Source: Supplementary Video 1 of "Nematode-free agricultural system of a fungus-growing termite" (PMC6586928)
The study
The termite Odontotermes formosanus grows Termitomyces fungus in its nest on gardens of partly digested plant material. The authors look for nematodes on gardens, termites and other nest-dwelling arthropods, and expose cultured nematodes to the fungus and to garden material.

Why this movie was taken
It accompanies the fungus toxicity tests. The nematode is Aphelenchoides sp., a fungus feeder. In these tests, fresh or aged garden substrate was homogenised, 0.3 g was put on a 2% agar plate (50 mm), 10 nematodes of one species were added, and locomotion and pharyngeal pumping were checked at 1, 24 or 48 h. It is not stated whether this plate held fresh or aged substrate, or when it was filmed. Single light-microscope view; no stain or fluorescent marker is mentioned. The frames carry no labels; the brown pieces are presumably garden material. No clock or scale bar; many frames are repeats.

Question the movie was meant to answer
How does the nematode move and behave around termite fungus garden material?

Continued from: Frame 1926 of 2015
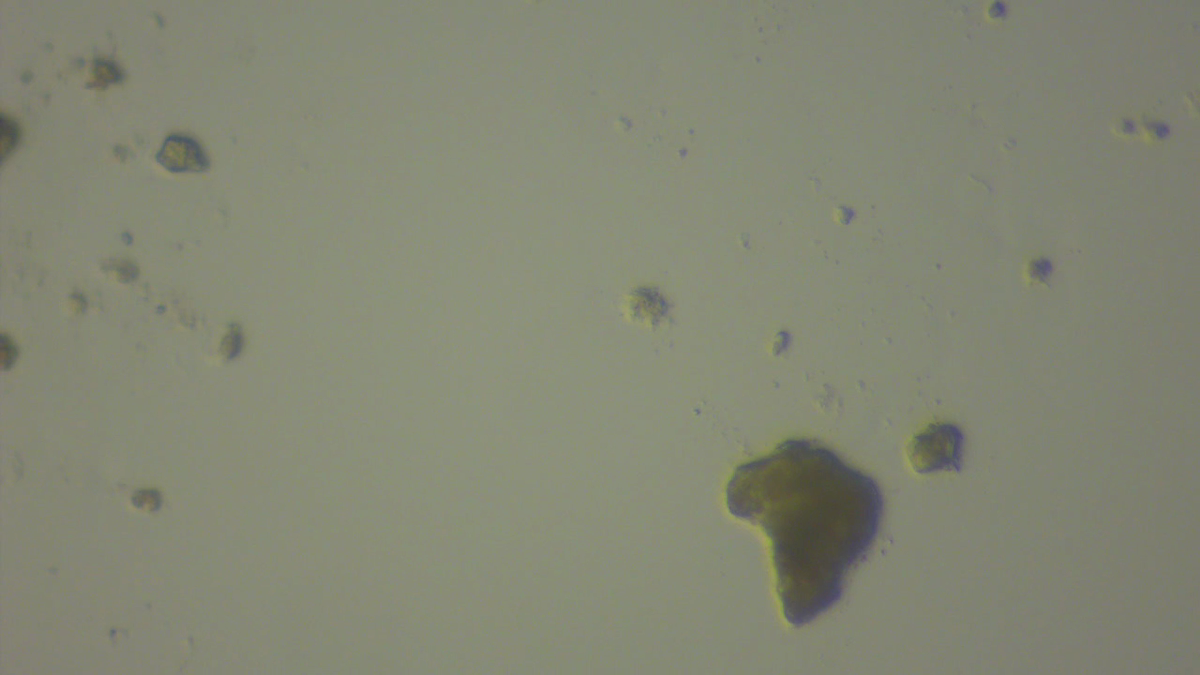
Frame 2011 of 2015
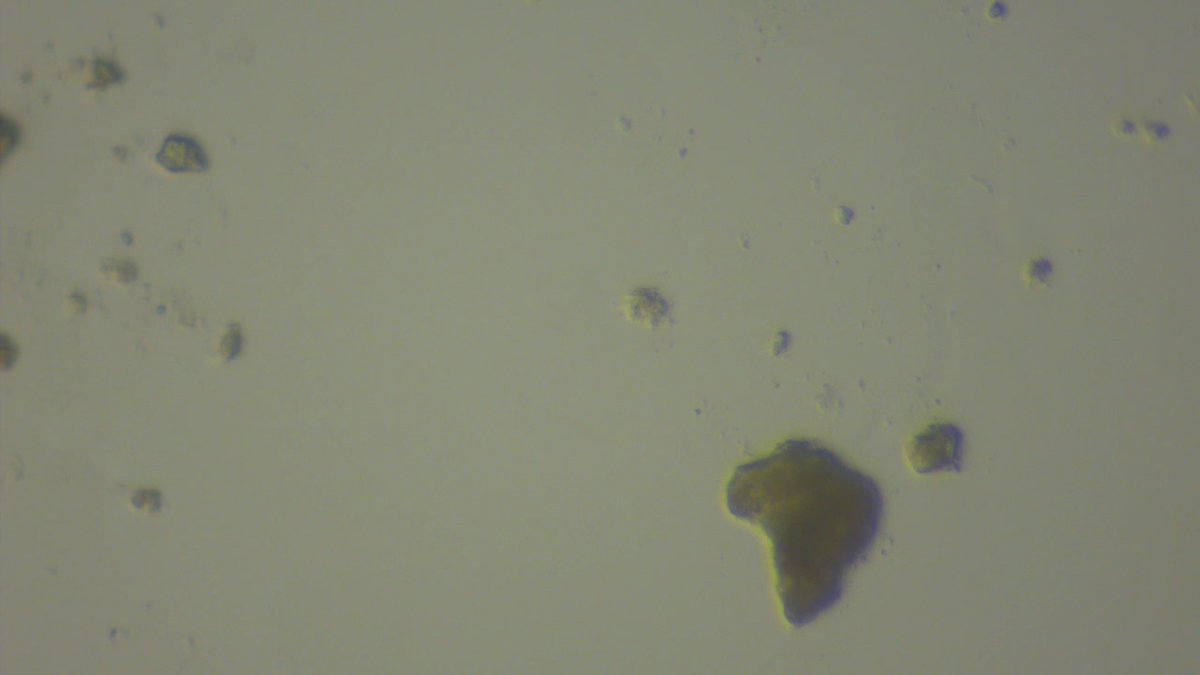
The worm stays hidden in or beneath the garden, with no visible change through nearly the end of the movie. No part of its body emerges around the fragment, and the fragment and its small neighbour hold their positions. The worm has therefore not visibly left after entering, but this interval is short compared with its slow entry, so it shows only brief residence and not a lasting preference.

Its muscles can no longer be assessed. A worm that is feeding on hyphae, resting, turning in a small space or losing muscle function could all leave the opaque fragment undisturbed. The last direct evidence of its condition remains the tail slipping inside, which showed slow but effective movement. Whether garden compounds affect it afterwards would need the worm to be uncovered and checked for crawling and pharyngeal pumping.

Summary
Aphelenchoides crawls by alternating dorsal and ventral muscle contraction against a pressurised body cavity. Bends travel along the body and push on the surface. This genus feeds by piercing hyphae with a stylet.

At frame 1 the worm lay with one end at a notch in a presumed garden fragment. Until about frame 51 it mainly bent beside the garden. It then began to creep in, and by 141 about two body widths less of it showed; blur around frames 96–116 hid small movements. From 141 to about 1025 the tapered end, probably the tail, drew slowly toward the fragment with quiet phases and one slight backward step near 800–835, while the body largely followed its own curves, as expected in a forward crawl. At about 1030–1065 a blunt tip, probably the head, showed at the far edge while the tail backed out by half a body width. Entry resumed by 1200. A blunt tip emerged again at another edge around 1407–1429, then withdrew. A short tail piece remained at 1671 and was gone by about 1745; the worm stayed hidden through 2011. Real time and speed are unknown because there is no clock or scale.

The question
The movie answers this partly. This Aphelenchoides stayed in contact with the garden fragment and moved slowly into or beneath it, probably headfirst, with pauses and brief reversals. Frames 1 and 91 show the bending body, 906 the shortened exposed part, about 1041 and 1413 the probable head at the far side, and 2011 complete concealment. Travel in both directions argues against complete paralysis until it disappeared. Each time the probable head reached open agar it went back under cover. This fits foraging or shelter seeking, but slowness could also reflect resistance or partial impairment. One worm, no control, unknown substrate age and exposure, and no visible stylet or pharyngeal pumping mean that feeding, preference and toxicity remain unanswered.

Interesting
First, the worm entered at the notch where it already had contact. It may follow edges by touch, or follow chemicals from fungus; I am unsure, since its approach was not filmed. Offering inert notched particles beside fresh, aged and sterilised garden pieces would separate these.

Second, the two ends seem linked. When a blunt tip showed at the far edge near frame 1030, the tail backed out; when one showed near 1413, the tail held still. The reversal is fairly certain, and that the tip is the head is likely but unproven. Avoidance of open agar, ordinary search or an irritant could explain the turning back. Counting reversals at the edges of garden, sterilised garden and inert pieces, with high-magnification filming of stylet and pharynx, would help.

Third, the notch closed between about frames 1620 and 1690, just before the tail vanished, and stayed closed. The closing is clear, its cause is not: the hidden body may be folded there, or the worm may have shifted soft material. Filming from below, or staining the worm, could locate the body.

